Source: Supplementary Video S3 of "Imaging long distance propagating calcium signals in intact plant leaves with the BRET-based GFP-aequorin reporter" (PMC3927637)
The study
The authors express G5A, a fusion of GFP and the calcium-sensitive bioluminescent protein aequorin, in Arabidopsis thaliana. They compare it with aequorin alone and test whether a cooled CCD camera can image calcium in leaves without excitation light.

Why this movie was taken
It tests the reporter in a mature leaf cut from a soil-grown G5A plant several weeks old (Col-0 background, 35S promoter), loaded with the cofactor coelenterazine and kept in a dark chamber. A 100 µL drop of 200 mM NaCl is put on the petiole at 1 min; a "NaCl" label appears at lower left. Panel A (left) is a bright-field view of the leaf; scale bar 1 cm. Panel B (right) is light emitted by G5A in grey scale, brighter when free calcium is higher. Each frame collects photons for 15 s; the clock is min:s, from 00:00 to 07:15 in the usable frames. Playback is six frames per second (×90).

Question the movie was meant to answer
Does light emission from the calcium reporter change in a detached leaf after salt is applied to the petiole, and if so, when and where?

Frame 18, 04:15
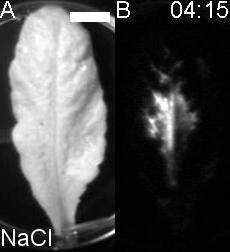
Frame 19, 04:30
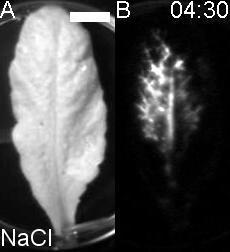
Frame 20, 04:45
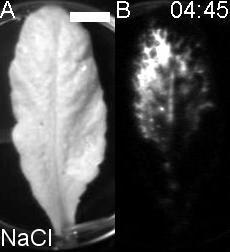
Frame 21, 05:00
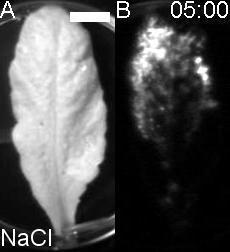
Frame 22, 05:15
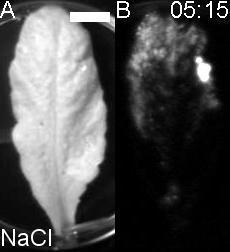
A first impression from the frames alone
The midrib fires as two abutting segments about 45 to 60 s apart, with a fixed boundary between them. Seen: the proximal midrib line (04:15 to 04:45) ends distally at almost the same place where the late distal line (05:15 to 06:00) has its basal limit. By eye the two ends match to about 1 mm, and neither creeps visibly across. The distal segment lights only after the blade on both sides has fired and the proximal segment has faded. Known: excitable tissue can be refractory after firing, and aequorin is consumed. Inference: the distal segment may be excited by side veins or from the tip and stop where midrib tissue is refractory or spent. Alternatively, a major lateral may divert the trigger at a vein junction, or loading or tissue depth may change there. The notes record the late midrib and its fixed lower limit, but not that it complements the first segment.

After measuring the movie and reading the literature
Leaf midrib glows longer toward the tip
In one cut, salt-treated leaf the calcium glow along the midrib has a fixed break about 30% of the way down from the tip; beyond it the glow lasts about twice as long, but the wave front crosses without a clear pause, and a second leaf shows neither the delay nor the longer main glow.

After salt reaches the petiole, a calcium wave runs up the midrib and spreads into the blade. The first reader saw the midrib fire as two abutting pieces, the distal one 45-60 s late, and suggested that it was lit from the tip or side veins and stopped at refractory or spent tissue.

Two results limit this. The second detached leaf (S4) has no gap and no jump in duration (0 of 1). And in the main leaf the front crosses the border without a clear pause.

The border itself is real in the main leaf. In frames 22-26 the basal end of the late line stays at y = 71-75, about 1 mm of scatter, and the earlier line advances up to the same place. A fit to the narrow line gives a centroid step of 52-60 s over a few millimetres.

"Two firings" is not required. Half-maximum onset is frame 18.4 on both sides and then later toward the tip; the offset jumps from 20.3 to 24.7. Duration is 1.9-3.1 frames below the border and 3.6-6.3 above. Bright blade beside the midrib could fake early light, so I built frames in which the distal midrib stayed dark until frame 22. Raw light there in frames 20-21 would be 6-47; the real value is 93-94. Early light from the midrib position is therefore more than glare. It may still come from blade lying over the vein: with a broad kernel the light keeps rising into frames 22-23, so a late response of deep midrib cells remains the main rival.

The mechanism is untested and the proposed one unsupported. There is no tip-to-base order and no clear step in total light at the border. Tissue rarely fires strongly again: 337 of 3879 strongly lit pixels in S4. This fits refractoriness, used-up reporter or separate supply sectors, and does not test the border.

In S4 a distal midrib line with a settled basal edge at a similar relative position persists, chiefly as a weak late tail. So an edge is seen in 2 of 2 detached leaves, and the jump in duration in 1 of 2.

The source paper already plots the step in Figure 8D, with one 0.31 mm/s arrow drawn through it and no comment in the text read. Bellandi et al. report vein-led salt waves starting at variable sites, with no midrib border in the passages read.

Overall: a real, already plotted, undiscussed feature of one leaf, better described as longer emission beyond a fixed edge. A non-consumed sensor at 1 s resolution with vein anatomy, in several leaves, would decide whether it is biology.

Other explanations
(1) A genuinely late response of deep distal midrib cells beneath blade that fires early (about 27%). For: ridge centroid step of about 55 s; late rise in deconvolved light. Against: midrib-position light is already 93-94 in frames 20-21, more than glare gives. Needs depth resolution, not available.

(2) Excitation from the tip or side veins, stopped by refractory or spent midrib (first reader; about 6%). For: strongly fired tissue rarely fires strongly again: 337 of 3879 pixels in S4 exceeded 100 in the second wave, and 28 of 1196 in the main movie exceeded 40. That is not a test at the boundary. Against: ridge centroids run weakly base to tip, about 23.5 at y = 56-64 and about 24 at y = 40-48, though not monotonically (23.1 at y = 52; 23.5 at y = 28). One S4 basal midrib strip peaked at 161 and later 175 (possibly different cells). Needs a second stimulus; cannot be run.

(3) Step in loading or reporter (about 5%). Against: total midrib light is 509-573 at y = 68-74 and 411-583 at y = 80-92. For: there is a shallow minimum at y = 80-86. Saturation makes totals approximate; no discharge or GFP map exists.

(4) Optical or subtraction artefact (about 2% for the line and edge, which show in raw frames and in Fig. 8D). Flank subtraction does exaggerate the delay. Bright field shows no obvious landmark at y = 75 but is a poor anatomical test.

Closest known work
PMC3927637 (source; opened): the nearest. Same leaf; Fig. 8D plots the step, fitted with one velocity and not discussed. What is left as new is only the description: continuous onset, fixed edge, longer emission beyond it, in one leaf.

PMC9586480 (Bellandi 2022; opened, passages read): salt, wounding and glutamate trigger fast vascular waves (vascular waves recorded at about 100-500 µm/s) and slower waves leaving the veins; salt waves start at varying sites along veins. Same: vein-led waves, variable initiation. Differs: cotyledons in the figures read, GCaMP-type reporter; no fixed midrib boundary in the passages read, and a search for 'midrib', 'refractory', 'secondary vein', 'leaf tip' and 'delay' found no match.

PMC12411437 (CNGC2/4; opened, passages read): spread of calcium from first-, second- and third-order veins into the blade. Differs: no split along the midrib in the passages read.

PMC11850895, PMC10975207 and PMC10828190 were search hits only, not opened.

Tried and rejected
Midrib minus flanks as sole evidence for delay: flanks near saturation drive it strongly negative in frames 19-21. Glare as the whole source of early distal midrib light: failed the synthetic control. Jump in duration as a general rule: S4 does not show it. Ignition from the tip: no tip-to-base order. Loading step: no clear matching step in total light. Border shared with the blade: late blade light fades gradually between about y = 54 and 74 at x = 148-164, not at the same sharp line. Bright-field landmark: none obvious. S1 and S2: too coarse. First S4 wave: mostly one half-blade, so it could not test the border.

